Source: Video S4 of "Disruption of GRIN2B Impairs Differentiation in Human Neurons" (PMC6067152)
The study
The authors use human induced pluripotent stem cells to make forebrain neural progenitors and neurons, and ask what GRIN2B, a subunit of the NMDA-type glutamate receptor, does in them. They compare control cells, gene-edited cells and cells from a patient.

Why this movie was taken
It is one of four matching calcium recordings (control, patient, and two edited lines). The cells here come from a patient with a heterozygous missense mutation (E413G) in the glutamate-binding pocket of GRIN2B, differentiated from progenitors for 21 days. Single grey-scale panel: Fluo4, a calcium indicator dye, brighter when calcium rises. Live widefield-type imaging (Zeiss Axio Observer Z1), one picture every 400 ms for 5 min according to the methods; vehicle (culture medium) added at picture 120 and NMDA (2 µM final) at picture 240. An "NMDA" label is printed at top left in the last frame. The file has about 361 distinct frames, so it may not cover the full recording; no clock or scale bar is visible in the frames seen.

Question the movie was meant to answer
Does Fluo4 signal in these cells change after vehicle or NMDA is added, and if so in which cells and by how much?

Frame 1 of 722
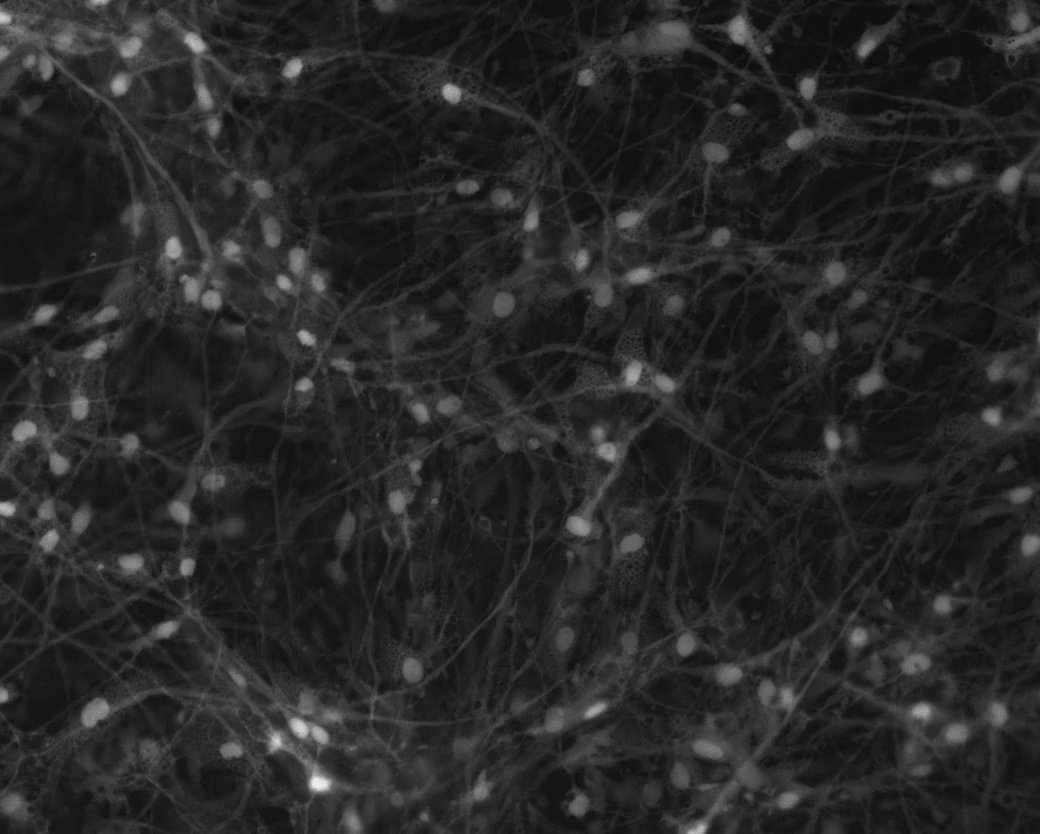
This culture is a mixed network of patient-derived forebrain cells at 21 days of differentiation. Compact cell bodies send out long thin neurites, many gathered into bundles that link clusters, as expected of young neurons. Among them lie broader, flatter cells with bright oval nuclei and foamy cytoplasm, where vacuoles probably exclude the dye; these may be progenitors or less mature cells, but no identity marker is shown.

NMDA receptors normally pair GluN1 with GluN2 subunits. Agonist on GluN2 and glycine or D-serine on GluN1 open the channel, and calcium enters once depolarisation relieves magnesium block. NMDA uses the same GluN2 pocket as glutamate, so E413G should weaken its binding; in other work this variant strongly lowers glutamate potency. One normal allele remains, so some working receptors are possible. The experiment asks whether 2 µM NMDA raises calcium beyond any effect of adding vehicle.

The cells are now at their pre-stimulus baseline, with Fluo4 faint in neurites and moderate in most somata and nuclei. A few much brighter cells, such as those in the lower-left cluster, may hold more calcium, but thickness, dye loading or poor health could explain them equally. One frame cannot show whether any cell is spontaneously active.

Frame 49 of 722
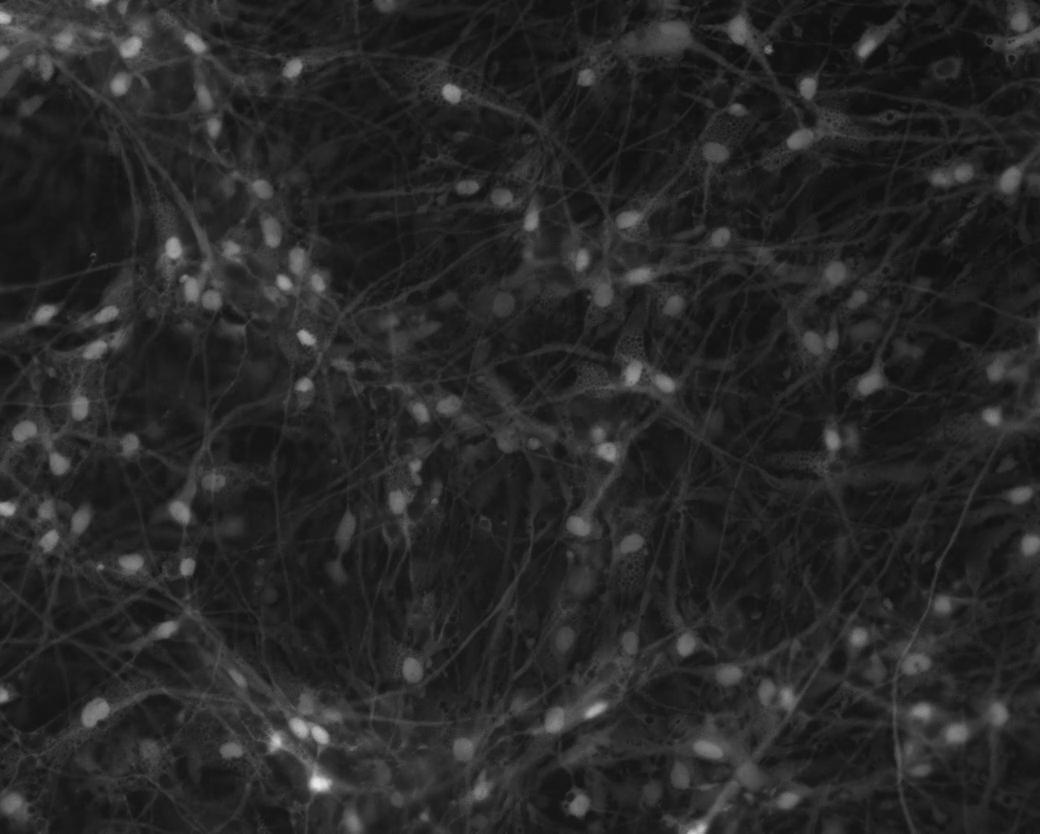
Before anything is added, individual cells are already changing their calcium on their own, against a slow general decline. One large, round-nucleated cell near the centre starts bright and loses about half its Fluo4 signal, and a broad cell beside the upper-left cluster fades even more. Meanwhile a round cell near the lower edge rises within a few seconds. Most other somata drift down by about 10%, so bleaching or settling after handling may contribute to the common part, but not to these larger and opposite changes.

A long, thin neurite at lower right lights up and stays bright. Its upper part rises first and its lower part about 5–6 s later, so calcium spreads along it far more slowly than an action potential, which crosses such a distance in milliseconds. A slow calcium wave or spreading entry through channels is therefore more likely than one spike; repeated firing that builds up unevenly is also possible. The fading in the round cells probably reflects pumps and exchangers clearing calcium after influx or store release; without blockers the source is unknown.

Later changes must exceed this background, in a population that is drifting down, before they can be credited to vehicle or NMDA.

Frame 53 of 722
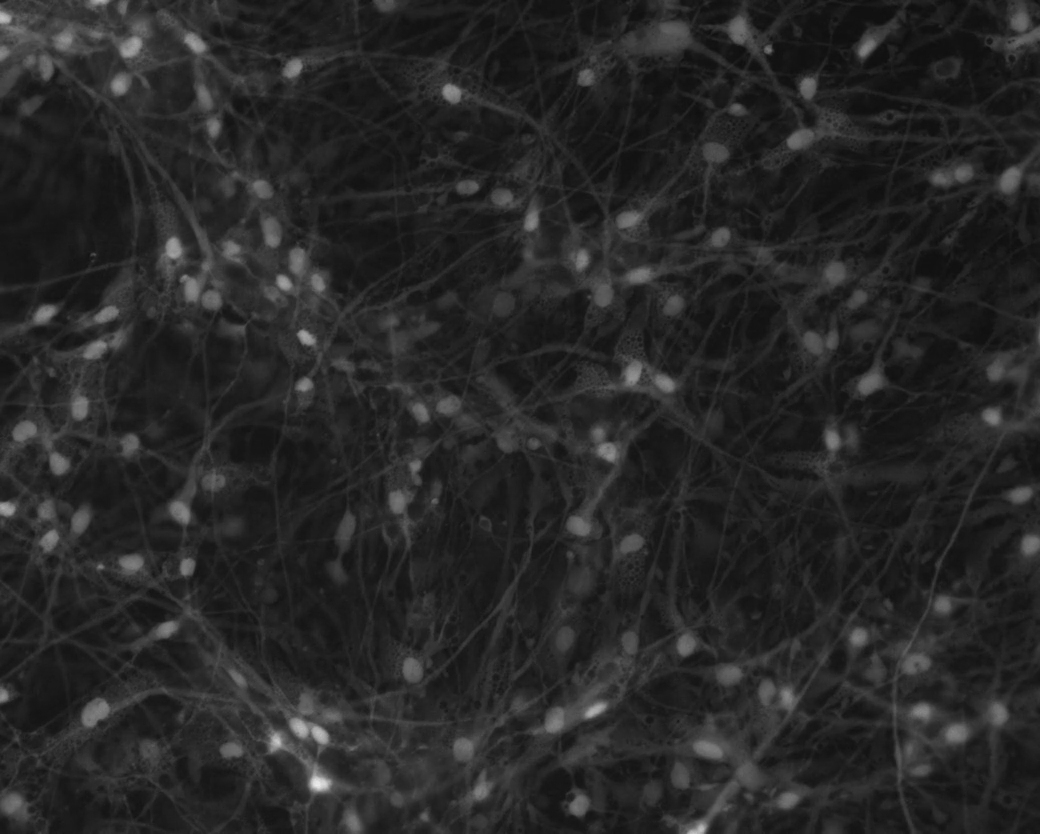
A broad, foamy process among the neurite bundles, below and left of centre, raises its calcium. Its vacuolated outline was almost lost in the background and becomes visible along much of its length over about 2–3 s, if file frames are 0.4 s apart. The dark vacuoles keep their places as the cytoplasm between them brightens, which favours dye reporting calcium in the cytosol over movement of the cell. Nearby somata hold steady, so a focus shift is less likely.

The source could be release from internal stores, as in progenitors and glia-like cells elsewhere, or entry through channels; the movie cannot separate these. The onset is still quicker than the slow fading seen earlier, as expected if calcium enters cytosol quickly and pumps remove it slowly.

The thin neurite at lower right is still bright, so its calcium is not yet cleared. This is still spontaneous, local activity before any addition, with no sign of network synchrony.

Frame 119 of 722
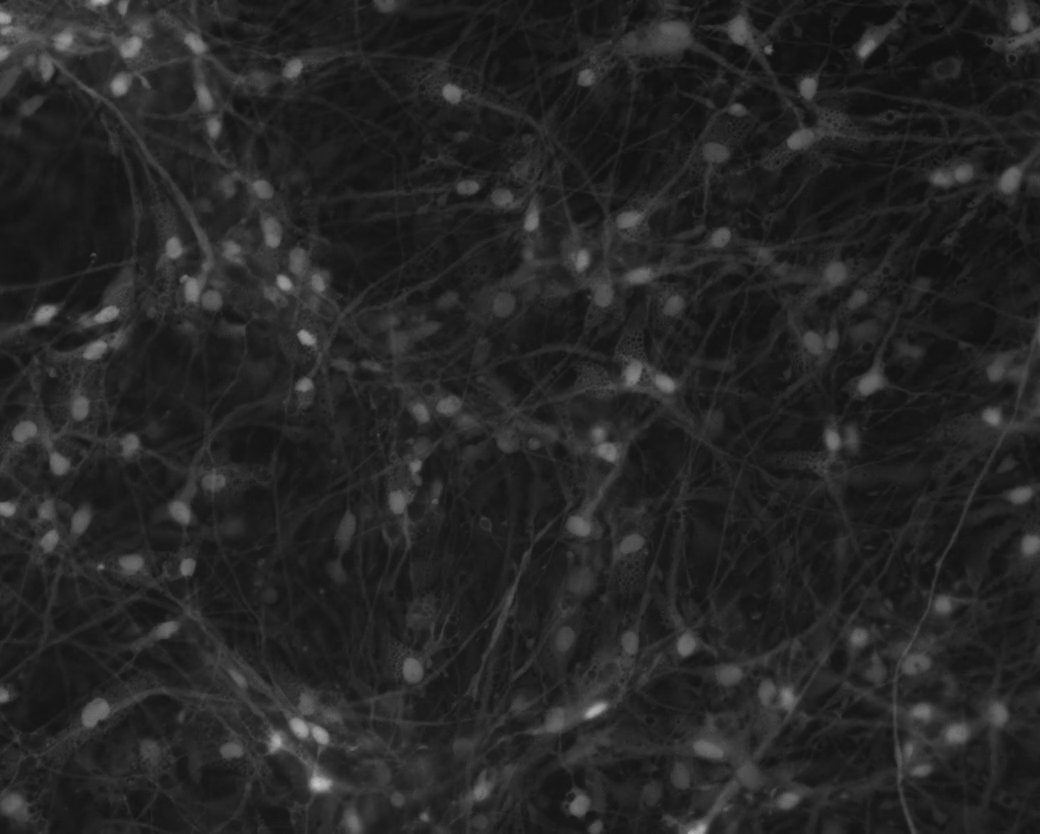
Calcium is shifting in individual neurites and somata, still without a shared network event. Below the centre, a slender oblique neurite or small bundle gains Fluo4 signal over several seconds and holds it, and fine strands beside the large upper-left bundle brighten later. Probably repeated firing or sustained depolarisation lets calcium enter through voltage-gated channels faster than pumps remove it, but store release is not excluded.

Other cells do the opposite. A round soma along the lower edge of the central sparse area, which rose just before, holds its signal and then loses more than half of it over about 20 s, and a soma to its right follows later. One soma in the upper-left cluster also drops strongly. These staggered declines stand out from the gentle fall of about 9% in the rest of the population, so they fit separate recoveries from raised calcium. The shared fall could be slow recovery, mild bleaching or dye loss.

The long lower-right neurite remains bright, so its elevation is prolonged rather than a brief spike. If the recording is complete from its start, all this precedes vehicle, making a downward drift part of the baseline.

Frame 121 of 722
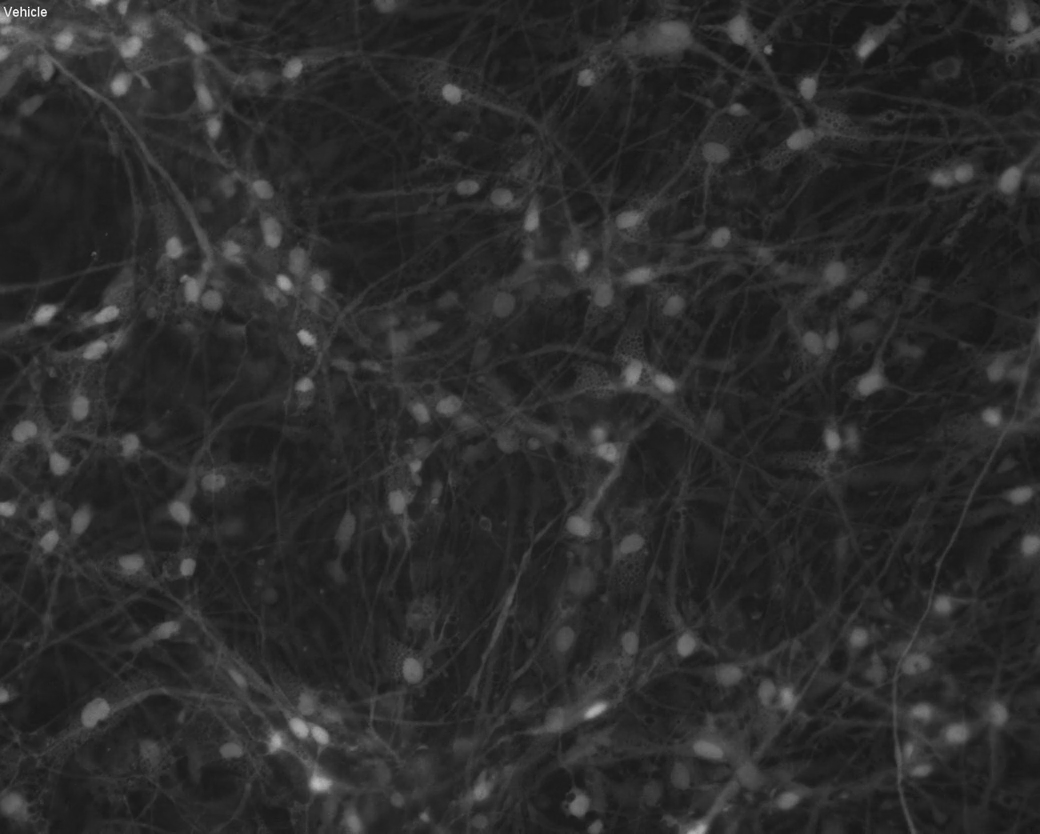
The culture has just received vehicle, marked by the "Vehicle" label, and cells show no general calcium response yet. Overall signal steps up by about 15%, but it does so in the gaps as much as in the cells, and the Fluo4 that somata show above their surroundings does not rise. Stray light or dye carried in the added medium explains this better than calcium entry. The long lower-right neurite stays elevated as before.

Vehicle tests whether addition itself moves calcium. Fluid flow can open mechanosensitive channels or release ATP, which mobilises stores in other cells, and medium may carry glycine or glutamate. Such effects can take seconds, so this first moment cannot exclude them.

The label's timing matches addition at picture 120 if each file frame represents 0.4 s, so the pictures compared here are about 0.8 s apart.

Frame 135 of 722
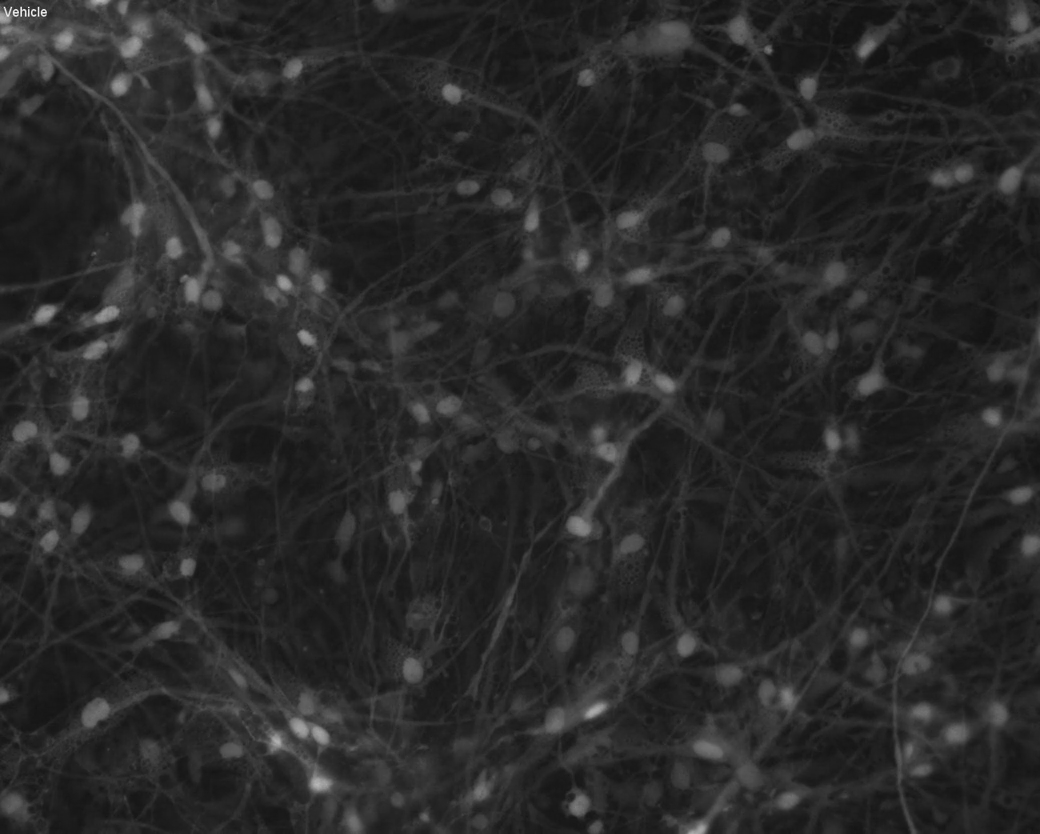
Within about 2–4 s of the vehicle label, on the inferred timing, one cell raises its calcium sharply. It is the broad cell beside the large upper-left neurite bundle that had been bright at the start and faded before addition. Its soma and the branching processes around it light up together, mostly within about 2 s, and stay bright to the end of the interval. The fast rise and plateau suggest that influx or store release quickly outpaces clearance and then roughly balances it.

At about the same time, a soma just right of centre gains about a quarter of its signal or more, and the thick process joining it to its neighbours brightens modestly, perhaps through depolarisation and voltage-gated calcium entry. An elongated soma along the lower edge of the central sparse area also begins to recover signal.

The timing allows a weak vehicle effect, through flow, released ATP or glutamate in the medium, and the broad cell may be especially sensitive to such stimuli. But it was also high before any addition, so coincidence remains plausible. Most somata and the still-elevated lower-right neurite do not respond, so vehicle has so far produced no network-wide rise.

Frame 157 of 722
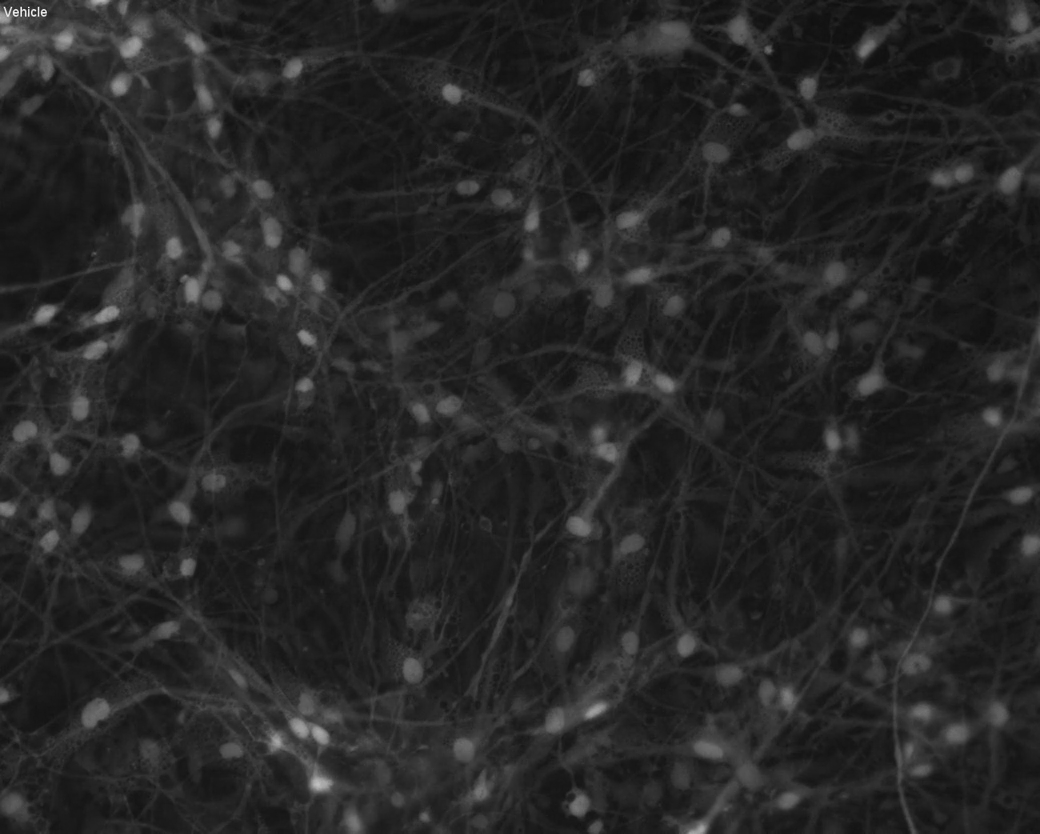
Calcium is falling in cells that were raised earlier while others switch on, so the culture is still active cell by cell about 14 s after vehicle, on the inferred timing. The soma just right of centre and its thick process lose Fluo4 signal gradually, the broad upper-left cell begins to decline, and strands of the large upper-left bundle also dim. All are probably returning toward baseline as pumps and exchangers remove calcium after influx eases.

Meanwhile the round soma at the lower edge of the central sparse area rises from near background over about 5–6 s, reaching half its height roughly 10 s after vehicle, and then holds. This is the soma that faded there before addition, so it cycles between release or influx and recovery. A foamy cell just above and to its right also brightens modestly, slightly earlier.

These staggered onsets resemble pre-vehicle activity. A delayed ATP effect is possible, but most somata and the still-bright lower-right neurite hold steady, which strengthens the case against a broad vehicle response.

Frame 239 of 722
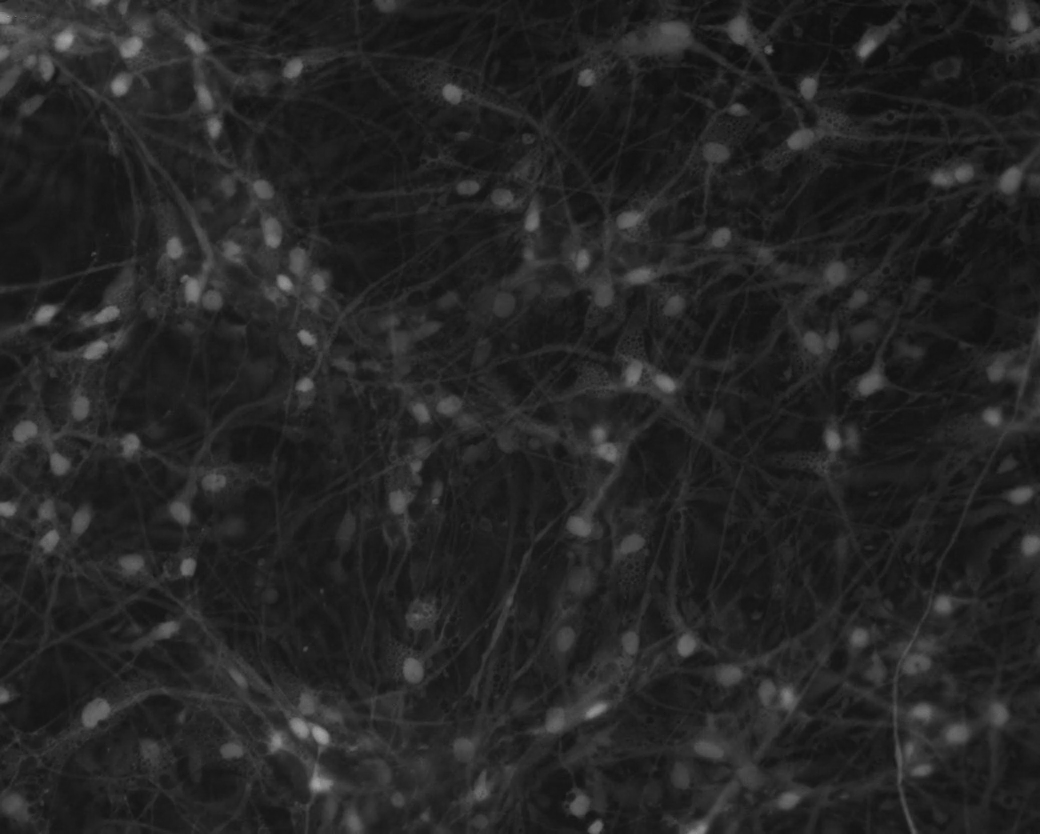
Cells raised during the vehicle period are now mostly recovering, so the culture approaches NMDA with local calcium elevations reduced. The broad cell beside the upper-left bundle loses most of its Fluo4 signal within about 6–8 s early in this interval, then stays near background. Its elevation lasted roughly 17 s at half height, so this was a transient: probably influx or store release stopped and pumps and exchangers cleared the calcium.

The round soma at the lower edge of the central sparse area fades more slowly through the interval and is still above its pre-rise level, a second decline that supports cycling. The long lower-right neurite dims only in its upper part, the part that lit up first, while its lower part holds, so recovery may be following the same path as the rise. A soma at the bottom border does the opposite and keeps gaining calcium.

Most somata fall a little further, by about 5%, over these 33 s, so no broad delayed vehicle response has emerged. The vehicle label is gone, and NMDA should come almost immediately; this is its best baseline.

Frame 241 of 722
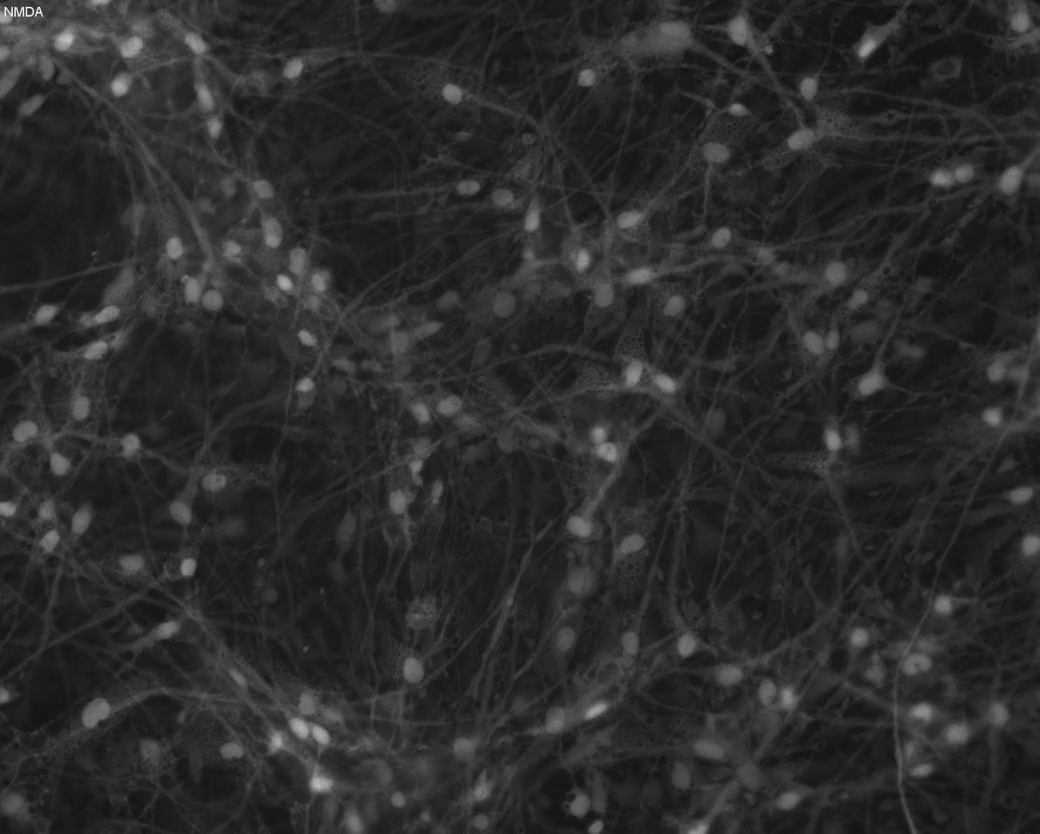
The culture answers NMDA almost everywhere at once. In the first picture after the label, about 0.8 s on the inferred timing, Fluo4 in a typical soma rises about 20% over its local surroundings, and roughly four somata in five gain more than 10%. Neurites, bundles and several foamy cells brighten with them, and the broad cell beside the upper-left bundle re-emerges from near background. A background lift like the one at vehicle is also present, but vehicle left soma contrast unchanged, so the extra signal in cells most likely is calcium.

NMDA probably opens receptors that still bind it, those with normal GluN2B or other GluN2 subunits, and the depolarisation then recruits voltage-gated calcium channels and glutamate release from neighbours. Foamy cells may be joining through released glutamate or ATP. Such a simultaneous start is fast for agonist still mixing, so a short recording gap during addition is possible.

A few somata do not rise. The long lower-right neurite slips slightly instead, so its calcium is regulated separately from the rest.

